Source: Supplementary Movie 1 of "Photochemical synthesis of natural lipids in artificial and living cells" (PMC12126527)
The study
The authors test a light-driven chemical reaction in water meant to join a hydrocarbon tail to a single-chain lipid precursor, and ask what the mixture does on a microscope slide. The intended product is the phospholipid POPC.

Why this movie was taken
It is the illuminated sample; other movies are controls kept dark or lacking the photocatalyst. There are no cells, and no genotype applies. The mixture contains an acrylate-modified lysolipid (1b), an NHPI fatty ester (2b), the reducing agent BNAH and the photocatalyst eosin Y in PBS. For the matching figure the concentrations are 0.83, 1.25, 2.5 and 0.05 mM. A drop of 1-2 µl lies under a coverslip. Green light (530-580 nm) comes from the microscope's excitation source. Single panel, greyscale phase contrast; no fluorescent marker is shown. The movie covers 30 min; no clock is printed and the frame interval is not given. A white scale bar appears at lower right in the last frame, but its length is not stated for this movie.

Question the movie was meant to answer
Does the appearance of the mixture change during illumination and, if so, how, when and where in the field?

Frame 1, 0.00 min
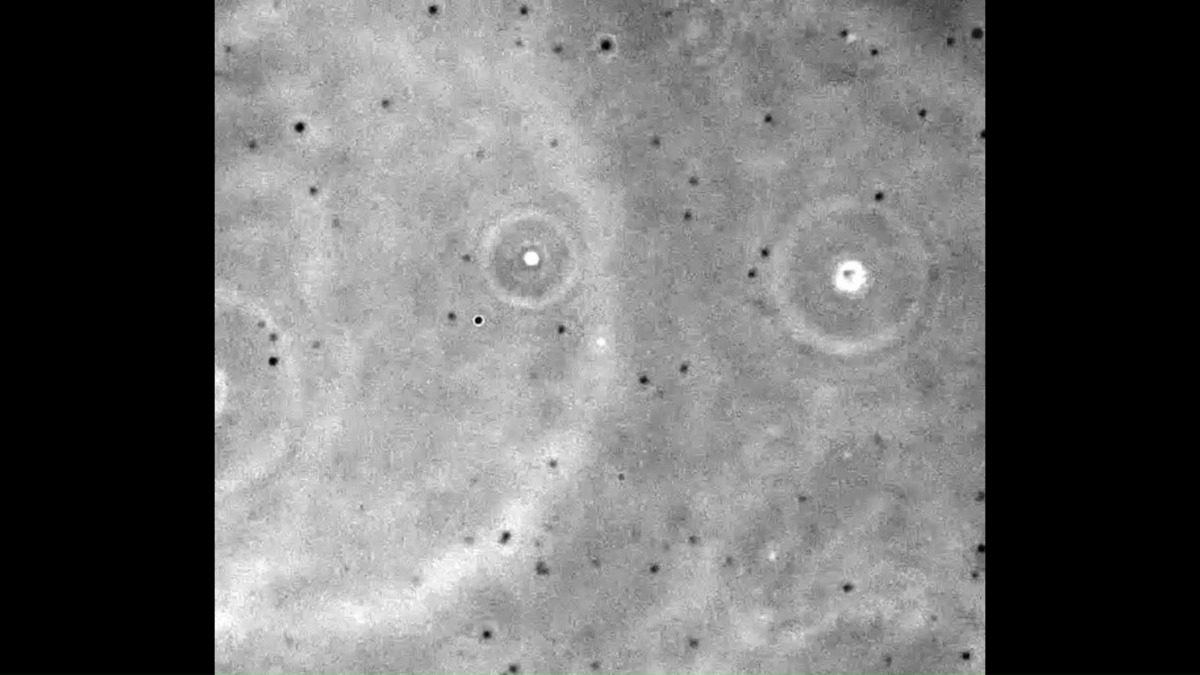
This is a cell-free model of membrane lipid synthesis, in which one photochemical reaction stands in for the enzymes that add a lysolipid's second tail. Eosin Y should absorb the green light and take an electron from BNAH. Reduction of the NHPI ester 2b would then release carbon dioxide and an alkyl radical, which adds to the acrylate on lysolipid 1b to give POPC. That scheme comes from related photoredox chemistry; the movie cannot show it directly. The change in shape matters: single-chain amphiphiles generally favour micelles, whereas two-tailed POPC packs into bilayers that can close into vesicles. The experiment asks whether light drives such a reorganisation.

At the start, the mixture is already heterogeneous but shows no clear vesicles. Small, compact, dark particles are scattered through the drop, and their contrast comes from a refractive index different from the buffer's. They are probably droplets or aggregates of poorly soluble reactants, perhaps 2b with associated lysolipid, although phase contrast cannot identify them. The few bright spots inside wide rings are more likely out-of-focus particles with diffraction halos than membranes. Any micelles would be too small to resolve, so the apparently empty medium may still hold lysolipid.

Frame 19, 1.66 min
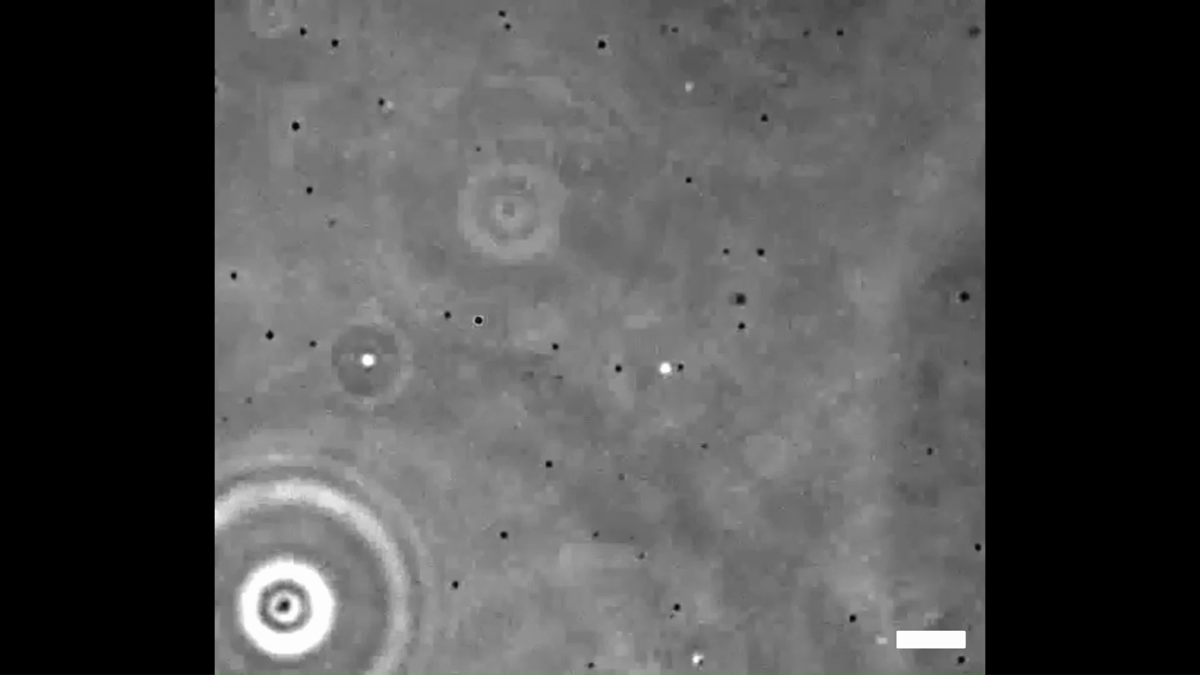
One elongated aggregate already seems tethered to the glass right of centre, while the rest of the drop mainly mixes. A dark dot there at 0.09 min is a straight rod about 0.4 scale bar long by 0.18 min. It pivots by 0.46 min, then alternates between a dot, a dot with a blurred tail and a two-lobed rod (1.10-1.20 min) without leaving its site. A short rod held at one end and swinging out of the focal plane would look like this. It may be an amphiphile aggregate present from the start or very early product; its composition is unknown. Other rods drift through.

A large out-of-focus body crosses the field in fairly even steps, and its whole set of rings travels with it. Such steady transport suggests flow in the thin liquid layer, perhaps from evaporation or mild heating, more than diffusion. The rings remain best read as diffraction halos, not nested bilayers.

About twenty compact dark particles, by contrast, keep their relative positions, so I would correct the earlier note: these are probably stuck to the glass, although most others move. One that ignores their small shared shift is probably dirt in the optics.

No particle visibly swells or develops a thin-walled outline. POPC may already be forming, but either too little has accumulated or its assemblies are too small to resolve.

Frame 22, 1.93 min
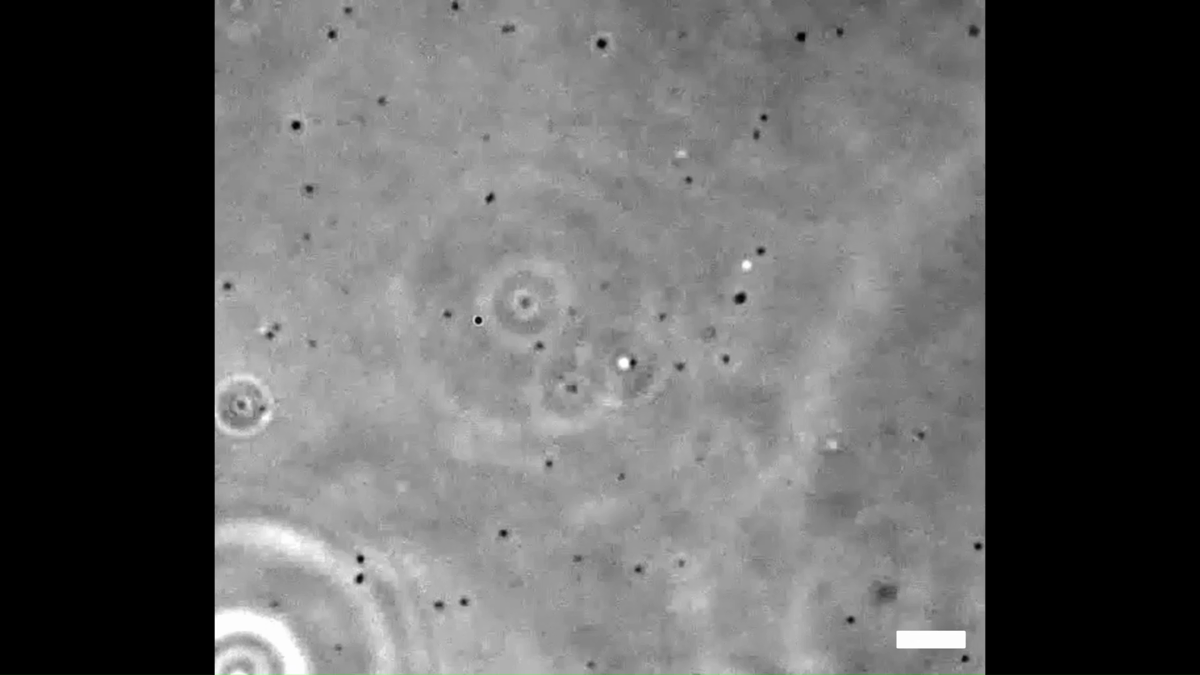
The drop is still rearranging its existing particles, with no vesicle yet identifiable. The tempting candidate is the body near the left edge. It goes from a bright spot with a wide faint halo to a compact dark core, then to a pale-rimmed disc. That sequence fits a particle moving through the focal plane better than a membrane swelling, because it shrinks to a compact form before its rings widen again.

Motion now looks less like one steady flow, so I would soften the earlier note. The large out-of-focus body moves quickly in the first step and then nearly stalls, while the central ringed one shifts one way and partly back. Brownian motion plus local, depth-dependent flow is likely.

Beside one glass-bound particle, a second dark particle arrives and stays close through the interval. They may have stuck together, but overlap in projection is possible. Any POPC made so far therefore remains undetected.

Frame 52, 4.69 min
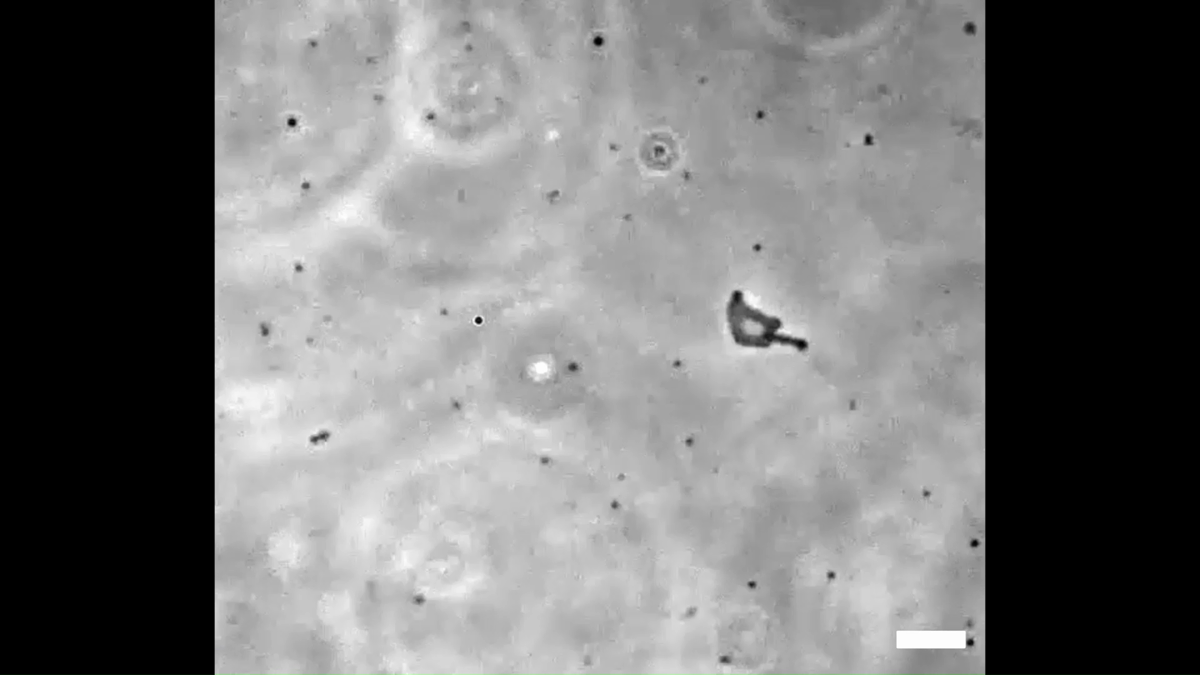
The glass-held body right of centre grows into a flexible filament, folds into a disc and then opens around a pale pocket, the first large restructuring under light. Faint blurred threads flicker around it from about 2.2 min, with a clearer tail at 3.31 min. By 3.50 min a dark stalk leads into a wide blur, so much of the filament probably stands out of the focal plane and part of its growth was hidden. At 3.96 min it lies longer than the scale bar; by 4.14 min it is an evenly grey, dark-edged disc with a stub. The anchor end stays put throughout, so this is not merely a particle passing through focus.

The disc then becomes four-lobed by 4.51 min, and at 4.60 min a pale pocket appears near one side. By 4.69 min the body is angular, with a pale interior and a rod-like arm. Lobing and opening within about 20 seconds look like rearrangement of existing membrane rather than swelling. Lobes closing around outside buffer, or a disc bending into a cup, could make the pocket; rapid water entry is another possibility.

Newly made POPC, mixed with remaining lysolipid and ester, may be hydrating into a soft lamellar phase that supplies the filament. Hydration of existing aggregates remains possible. Other glass-bound particles stay compact, so the change is local, and phase contrast cannot establish POPC or a bilayer.

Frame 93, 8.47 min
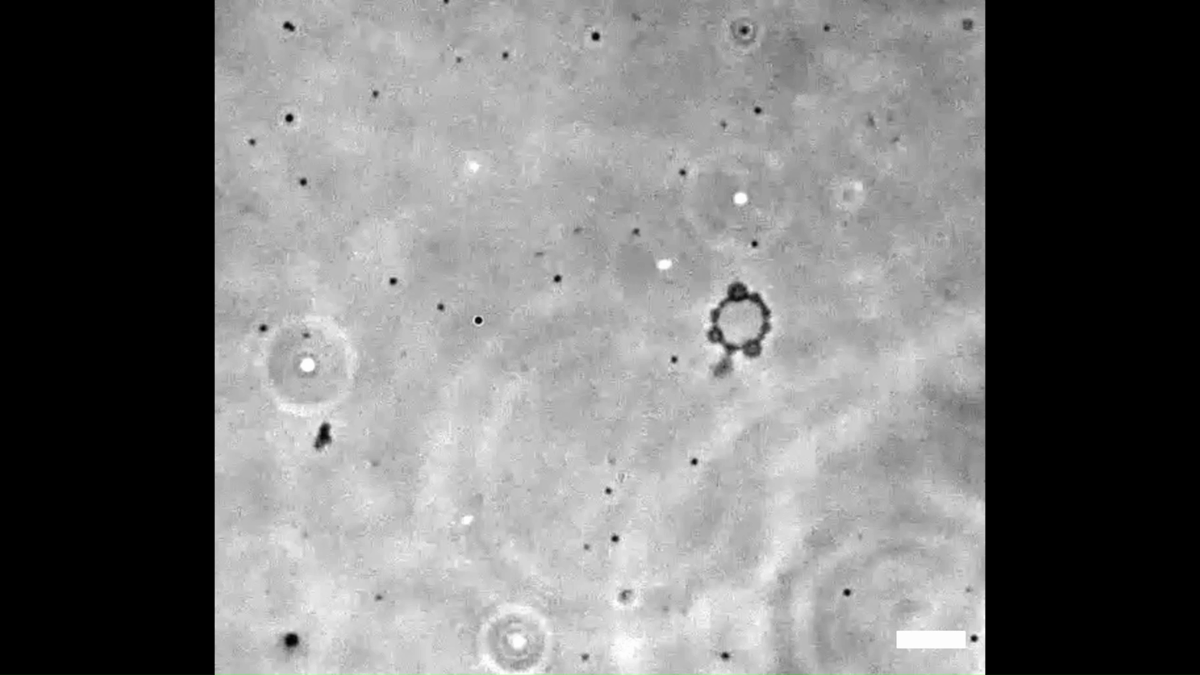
The anchored body becomes a closed, beaded ring around a pale lumen and then widens steadily, the strongest sign so far of membrane-like organisation. The ring is closed by 4.79 min, first as a thick grey band with dark inner and outer edges. From 5.15 to 8.47 min it grows to about 1.6 times its diameter while the band thins, so stored material is probably spreading into the wall, perhaps with new POPC adding area.

The lumen matches the surrounding buffer in contrast, which favours an aqueous interior but does not show that it is sealed. Besides a sphere-like vesicle, a looped tube, a torus or a cup would look similar from above.

Two rod-like arms stand on opposite sides at 4.79-4.97 min. The one at the original anchor end shortens into a stout bead by about 5.7 min, probably feeding the ring. The other swings in and out of focus, so its length cannot be judged. Small rings are visible in the rim from 5.15 min, probably daughter vesicles or pearled membrane still attached; oil droplets remain possible. This sustained widening weakens my earlier emphasis on rearrangement alone.

At the lower left, a particle that arrived by 7.27 min lies in focus as a short rod at 8.10-8.37 min and then looks like a dot with a blurred tail. Near the left edge, the paired aggregate pivots and becomes bulkier, probably by capturing particles. Most other glass-bound particles stay compact.

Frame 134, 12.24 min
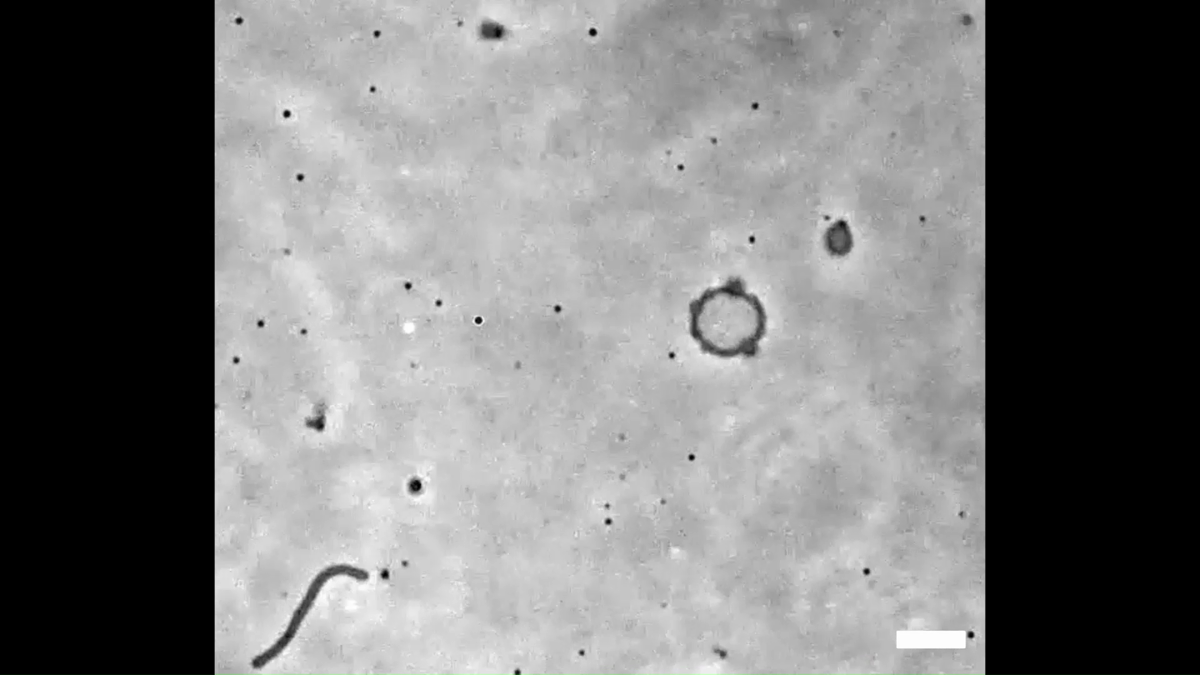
A second glass-bound particle extends a lamellar-looking tube, and a third site begins to swell, so the transformation is no longer confined to one anchor. The lower-left particle first carries a blurred, swinging tail, as a short rod pointing out of the focal plane would. From 10.21 min the tube lies in focus and lengthens from about 0.75 to 2.4 scale bars by 12.24 min, bending as it grows. Tilting may explain the first jump, but the steady lengthening afterwards at nearly even width looks like real extension, as myelin-like tubes do when lamellar lipid hydrates. Newly made POPC could supply the material, although hydration of existing amphiphiles remains possible.

Beyond the ring on its upper right, a compact dark particle settles by 11.23 min and enlarges where it sits. By 12.24 min it is an egg-shaped body with a grey interior, nearly twice as wide as at 11.41 min. Its arrival was by drift, but its swelling happened in view. A similar dark body arrives at the top edge by 11.78 min.

The ring widens by about a quarter. Its remaining tail contracts to a bead by 9.75 min and is gone by 9.94 min, probably drawn into the wall as an attached lipid reserve. The other rim beads persist; they blur at 12.24 min with slight defocus.

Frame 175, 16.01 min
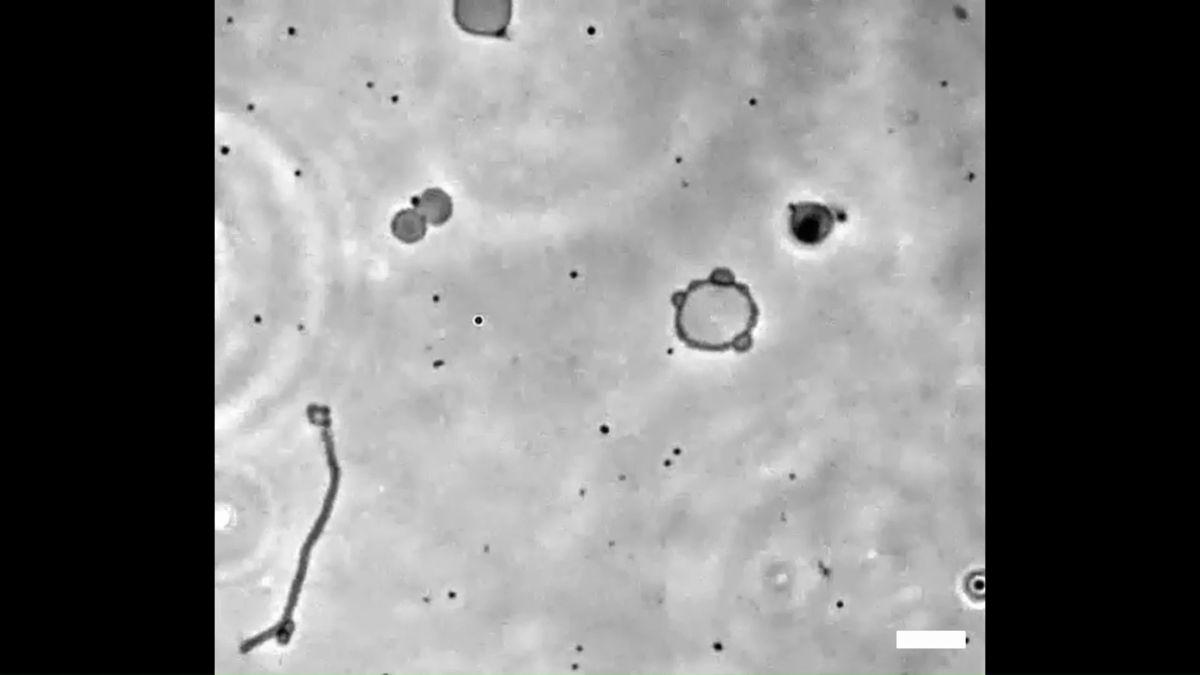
Growth now shows at several sites, and some of the grown bodies abruptly reorganise. The egg-shaped body widens about 1.75-fold to an evenly grey disc by 14.63 min. A dark spot appears inside it at 14.72 min, becomes a bar by 15.09 min and a crescent around a pale pocket by 15.37 min, while the outline loses about a third of its area by 15.64 min. By 16.01 min it is a smaller body with a dense core. Inward folding or an internal tubule taking up surface membrane could link the growing inclusion to the shrinking outline. The disc bending into a cup and turning edge-on is an alternative.

Near the upper left, a particle that arrived by 12.79 min swells into a grey disc. It is three-armed at 14.45 min but round again by 14.72 min, so this switch is fast and reversible. A dark rod attached to it broadens into a second disc by 15.37 min. The body at the top edge also enlarges. Continuing POPC synthesis would explain such sustained growth, but hydration could too.

The tube lengthens to roughly 1.7 times its starting length, gains a side bead and meets the left cluster, now a set of small rings; fusion is not shown.

The beaded compartment widens by about a tenth and keeps its left bead.

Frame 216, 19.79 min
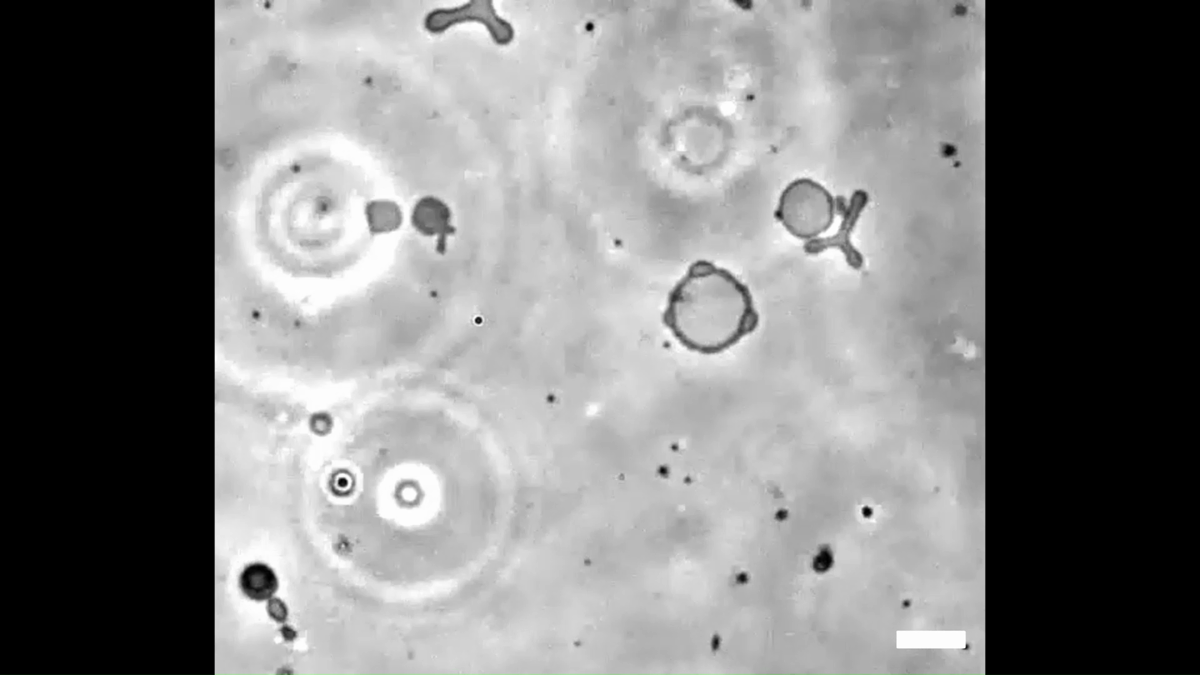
Several bodies now switch back and forth between compact and branched shapes, so they look like soft membranes with spare area rather than steadily growing solids. At the upper left, one disc is three-armed by 16.20 min, a knobbed rod by 16.75 min, three-armed again by 17.58 min and round by 18.77 min. The body at the top edge also stretches and branches. The one beside the former egg-shaped body is a disc at 17.21 min, a bent two-armed rod at 17.39 min, a disc again by 17.58 min and three-armed from 18.04 min onward. In vesicle models, starfish shapes and discs both arise by tuning the area difference between leaflets together with area and volume (PMC13108887). Continuing POPC insertion or uneven lysolipid between leaflets could drive this, though tilting may contribute.

The former egg-shaped body is an even disc again by 16.56 min, so its dense core was transient, not a stable fold.

The tube separates from the left cluster. From about 16.5 to 17.5 min it loses over half its length while nearly doubling in width, and a dense body builds at its base; by 17.85 min it is a dense sphere with small attached rings. Retraction with pearling is plausible. The left cluster consolidates into one ring, suggesting fusion or unfolding.

The beaded compartment widens by about 6%; its beads shift together late, suggesting rotation.

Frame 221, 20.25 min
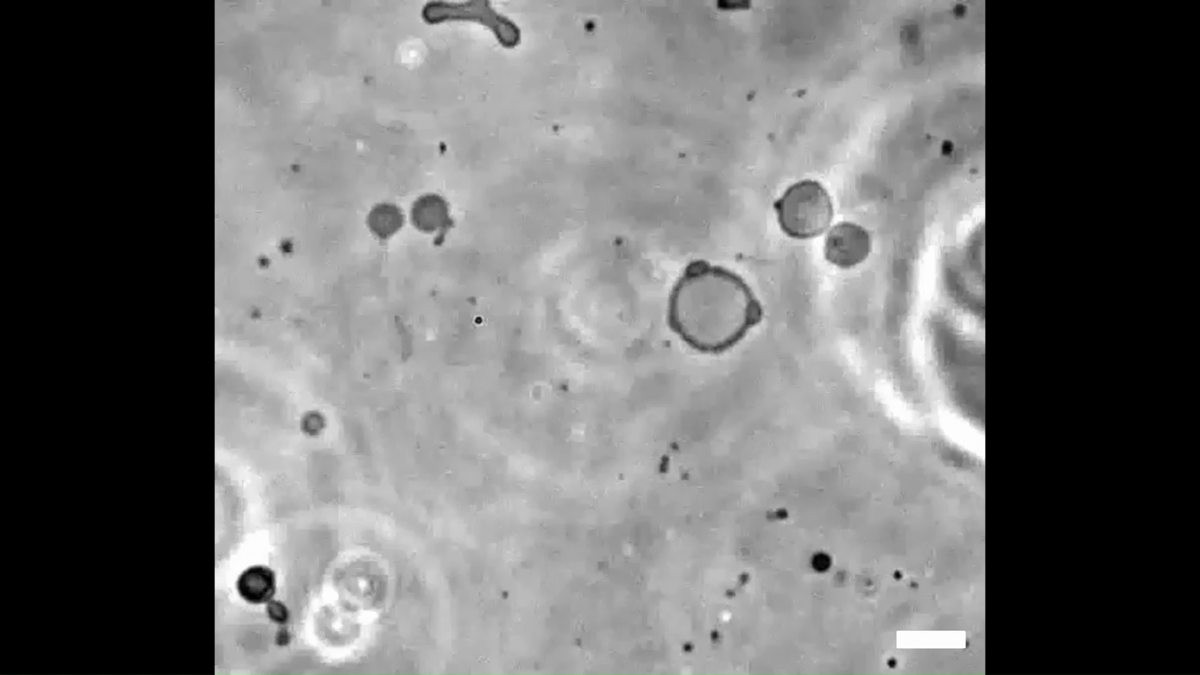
The three-armed body beside the former egg-shaped one relaxes into a disc, showing that these bodies can change shape much faster than they appear to grow. Its arms persist at 19.88 min, a web fills the space between two of them around a pale pocket by 19.97 min, and it is round by 20.06 min and stays so. That webbed intermediate argues against simple tilting, the alternative I raised earlier.

The branched and round forms cover roughly similar projected areas, so the disc is probably flattened rather than inflated into a sphere. A starfish-to-disc switch needs little new membrane: small shifts in the area difference between leaflets or in enclosed volume could tip it over. Continued POPC insertion or lysolipid redistribution might supply that shift, but about 11 seconds suggests release of an existing shape rather than synthesis of a new body.

The two discs touch without visible fusion. The beaded compartment does not measurably widen, and the top-edge body stays branched, so the switch is individual rather than field-wide.

